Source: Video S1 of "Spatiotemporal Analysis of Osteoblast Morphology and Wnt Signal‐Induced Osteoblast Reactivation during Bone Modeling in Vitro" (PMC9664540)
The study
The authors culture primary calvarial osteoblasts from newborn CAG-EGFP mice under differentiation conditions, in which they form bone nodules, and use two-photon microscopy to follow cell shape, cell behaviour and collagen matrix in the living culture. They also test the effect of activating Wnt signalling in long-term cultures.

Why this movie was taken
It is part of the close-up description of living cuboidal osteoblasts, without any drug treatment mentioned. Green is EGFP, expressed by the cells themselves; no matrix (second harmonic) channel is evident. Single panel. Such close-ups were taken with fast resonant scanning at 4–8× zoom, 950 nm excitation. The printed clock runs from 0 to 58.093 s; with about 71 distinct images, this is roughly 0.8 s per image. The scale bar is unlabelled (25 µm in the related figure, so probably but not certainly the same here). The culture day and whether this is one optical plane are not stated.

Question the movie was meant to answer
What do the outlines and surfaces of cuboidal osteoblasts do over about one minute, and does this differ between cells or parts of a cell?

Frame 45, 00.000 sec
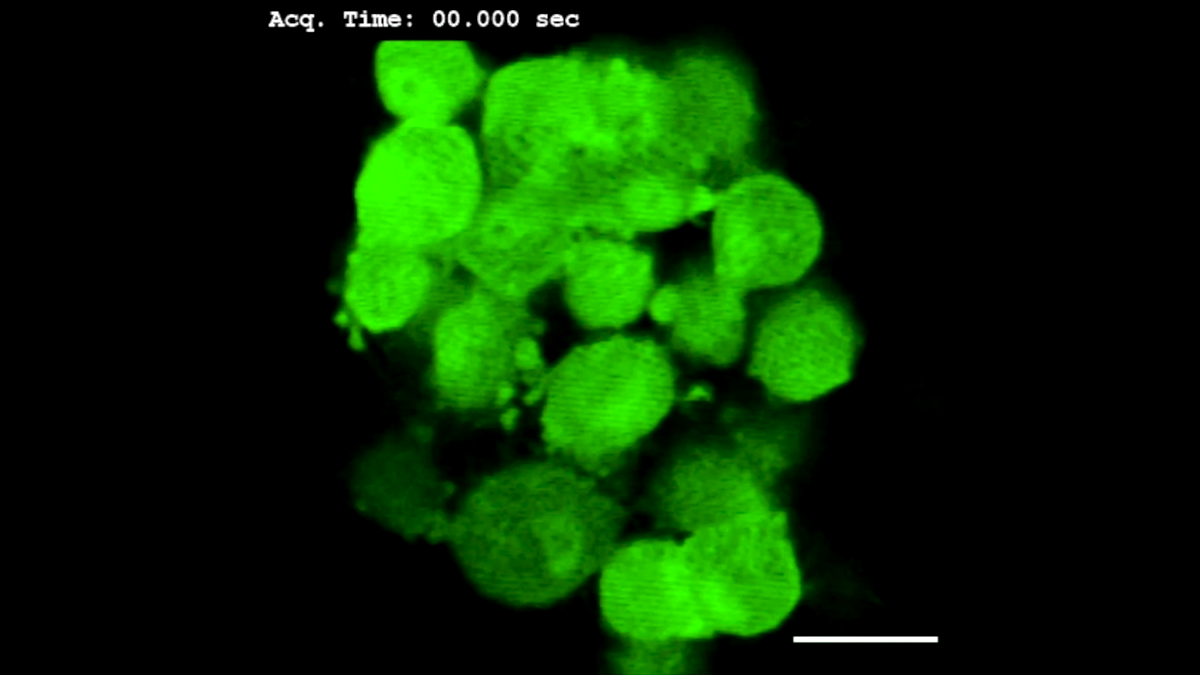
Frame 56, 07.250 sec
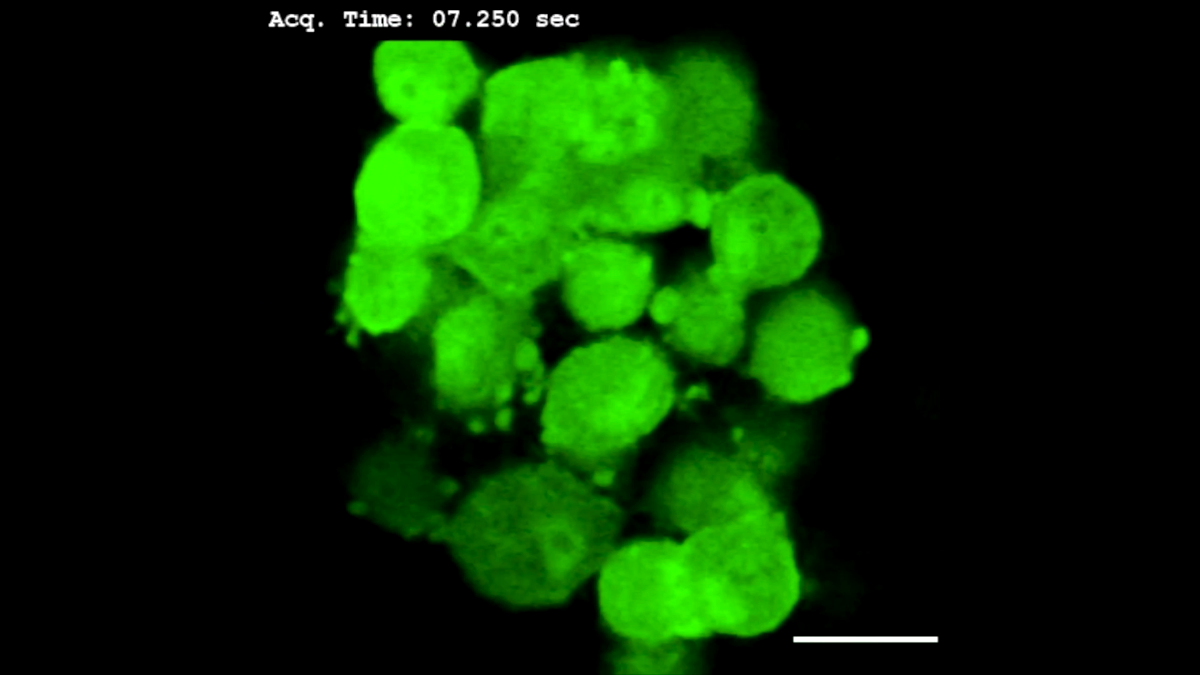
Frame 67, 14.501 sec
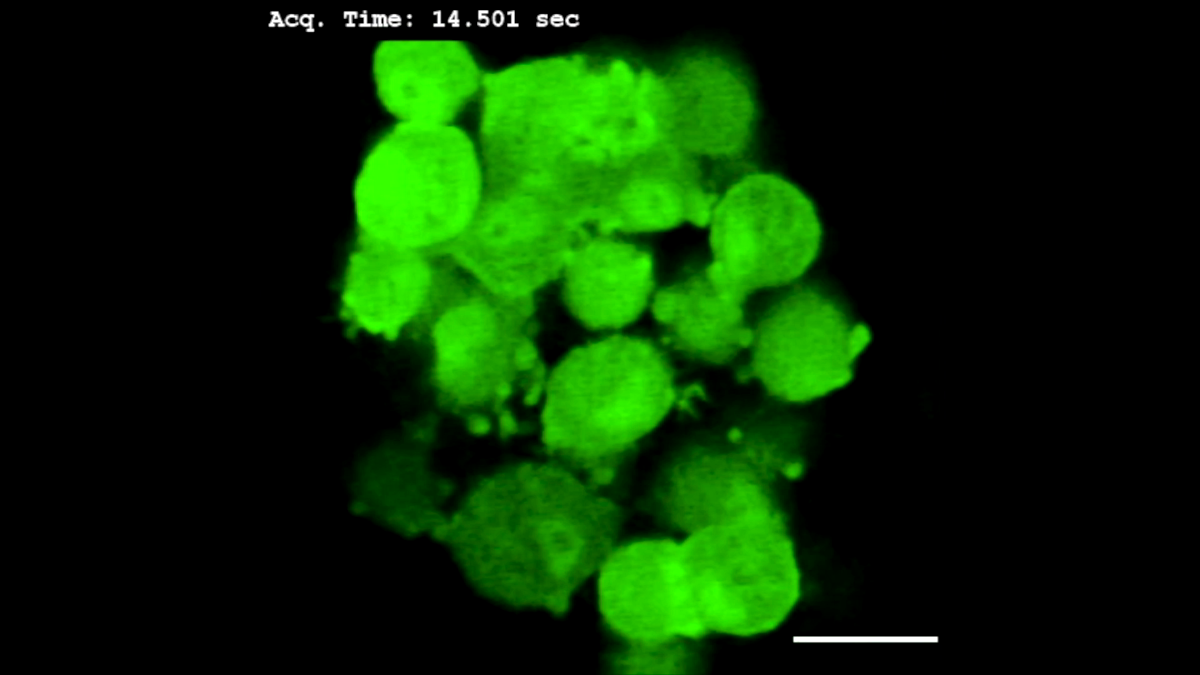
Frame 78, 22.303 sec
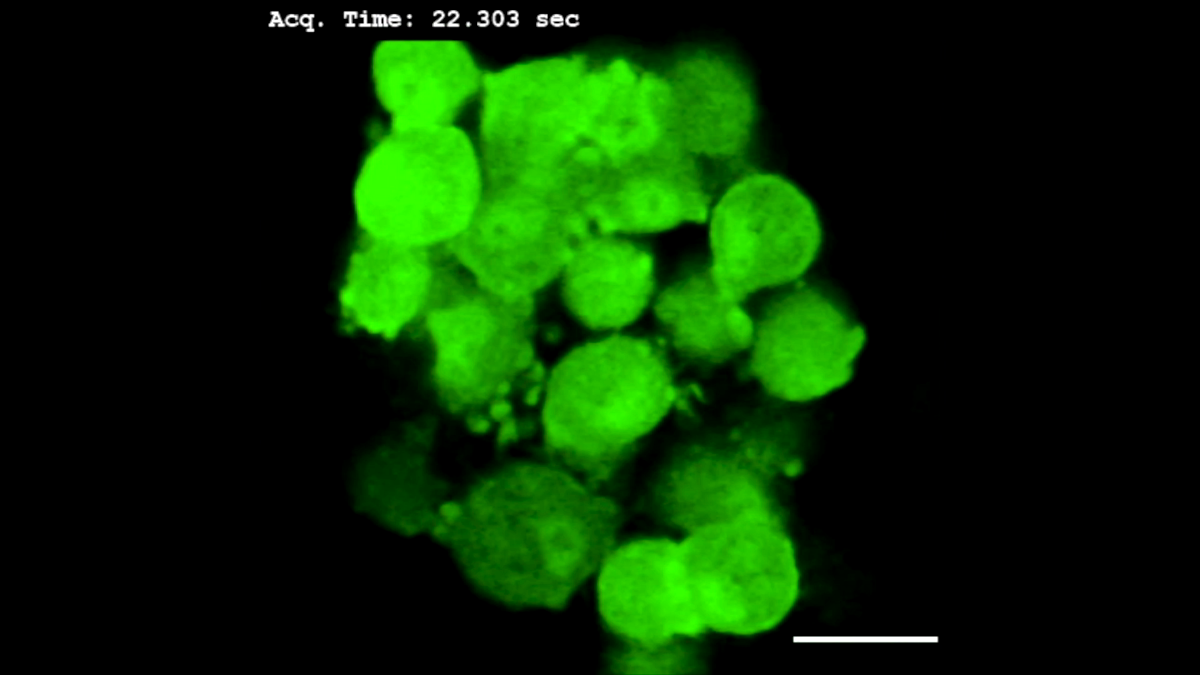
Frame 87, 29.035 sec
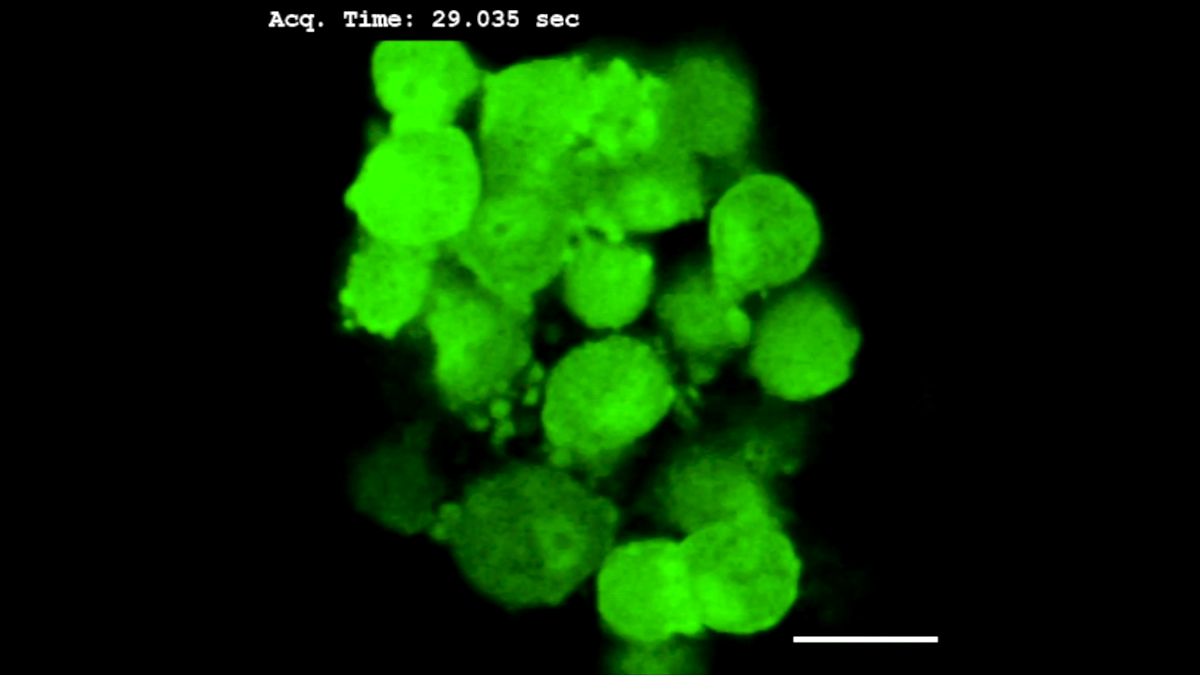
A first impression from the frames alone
One cell blebs in turn at three sites around its perimeter. Seen: a left knob sinks into the body from about 10 s. A right knob appears at about 14 s and is nearly level by 51 s. A new knob at the lower edge, near the fading right one, inflates from about 52 s to become the largest. Known: in other cells, cytoplasmic pressure can drive blebs, and some cells show blebs travelling round the perimeter (circus movements). Inference: pressure or cytoplasm released by one retraction may feed the next bleb, or a weak cortical zone may move round the cell. Three events in one plane cannot separate this from independent failures.

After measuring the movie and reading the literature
Blebs on one bone-forming cell overlap, without order
One small bone-forming cell pushes out at least four blisters around its edge within a minute, but they overlap in time and jump about in position, so there is no sign that they travel round the cell or that one feeds the next.

What cannot be tested comes first: with one colour in one apparent plane, pressure, cortex strength and bleb volume are out of reach. This is one cell.

That cell does bleb repeatedly. A left knob is already out at the start and is half gone at 18.7 s. A right knob inflates at 15.5-17.9 s and is half gone at 42.5 s. A lower-right one inflates at about 51-53 s and is still large at the end. These are the reader's three events; the intensity changes at each site far exceed those in neighbouring control regions. A fourth, dimmer knob on the lower edge, rising at 22.4-24.4 s, was missed.

With it included, the cell does not bleb in turn. In 3 of 3 onsets an earlier bleb is still partly out, and at the second the preceding one is at its peak. Positions run about 205, 0, 90-95, 48 degrees, with no constant direction. Across 9 cell groups, 33 successive steps were no shorter than shuffled ones (82 versus 80 degrees, p=0.61), and direction persisted in 8 of 24 pairs. Planted travelling blebs in all cells were found in 95-100% of simulations unless the steps were very noisy; travel in only some cells could be missed. Persistence was if anything below chance, a hint of alternation that was not planned for and is not claimed.

Does one retraction feed the next bleb? The left knob shrinks fastest at 15-22 s, when two blebs appear, which fits. But the decline speeds up smoothly beforehand, without a step, and the last bleb starts after most retraction is over. The cause stays untested.

As the last bleb inflated, the rest of the cell dimmed by 5.9%, its largest step. This looked like cytoplasm being drawn away. It occurred in 1 of 3 inflations in this cell and in none of 7 large events on others (one of them uninformative through saturation). Haze fell across the field at the same time, and two other dim cells dimmed as much, though two did not. A small focus shift is the likelier reading.

The source paper shows this movie in Figure 3C and reports blebs lasting about 27 s, quick to rise and slow to fall, on all sides in the horizontal plane. Order within a cell is not analysed in what I read, including Figure 5. Local versus cell-wide pressure is an established question, and body contraction during inflation is published for zebrafish germ cells. What remains is ordinary osteoblast blebbing, already in the paper.

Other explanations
(a) Circus movement. FOR: last bleb is next to the fading right one. AGAINST: order 205 -> 0 -> 90-95 -> 48 deg in 1 of 1 target cell, new separate knobs rather than a sliding one, no travelling order in 9 groups by a test that finds strong planted travel. About 0.03. 
(b) Release from one retraction feeds the next bleb. FOR: left retraction fastest (-6 to -7 units/s) at 15-22 s as the right and bottom blebs appear. AGAINST: the retraction speeds up smoothly beforehand without a step; 1 of 3 onsets (bottom) comes with the preceding bleb at its peak, another (last) after most retraction is over. No volume measurement possible. About 0.07. 
(c) Reverse coupling: a large inflation draws down the rest of the cell. FOR: body step -5.9% at 52.4 s, the most negative of 62; intensity-matched residual -9.9 at 52.7 s. AGAINST, and decisive for me: present in 1 of 3 inflations in this cell (-1.1%, +0.2%, -5.9%) and in none of 7 large events on other cells beyond 2 robust sd (one of these is 67% saturated and uninformative); field-wide haze falls at the same moment; two other dim cells dim as much over the same time (-7.3% and -5.5% against -6.4%), although two further dim cells do not (-0.6, -0.4%). The residual was also -8.3 at 13.8 s, when the mask included the shrinking left knob. A focus shift or stack movement explains it better. About 0.08; compatible with the best explanation. 
(d) Bottom or lower-right knob belongs to another cell: both adjoin this outline, an out-of-plane owner is not excluded. About 0.1.

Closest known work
Nearest: PMC9664540 (source, opened), the same movie with bleb duration, area and pooled direction. Left over: only that four blebs in one cell overlap without order, a description rather than a finding. 
PMC9337749 (review, opened, passages): in M2 melanoma cells blocking blebs in one region did not affect others (citing Charras 2005); in L929 fibroblasts and Entamoeba a bleb reduces later blebs globally (citing Tinevez 2009, Maugis 2010). Same question, different cells, with manipulation. 
PMC6391022 (opened, passages): zebrafish germ-cell body contracts and distant domains retract as a bleb inflates, total volume constant; nearest to rival (c), with the 3D volumes missing here. 
PMC7817837 (opened, passages): expansion much faster than retraction in DLD1 cells; same kinetics, other cell. 
PMC1564437, PMC2064524, PMC2736862: tried, not available, not read. PMC5532237: abstract only, bleb sites predicted from cell geometry in Dictyostelium.

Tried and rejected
Circus movement: rejected by order and discrete sites and by the order test with planted positives. First order test (80 vs 79 deg, p=0.52; persistence 33% vs 46%, p=0.94) had no positive control, put a neighbour's knob (280 deg) into the target and omitted the left knob; corrected in a check, same answer; also unchanged without the target (p=0.64, 0.97). Retraction feeding the next bleb: no step in the left knob's decline at the onsets. Drawdown at 52 s: looked cell-specific, weakened by haze, then matched in two other dim cells and not repeated at other events. Cell-mean signal as a volume proxy: falls from about 120 to 103 with haze loss, not usable. Video S2 zoom: order unreadable.

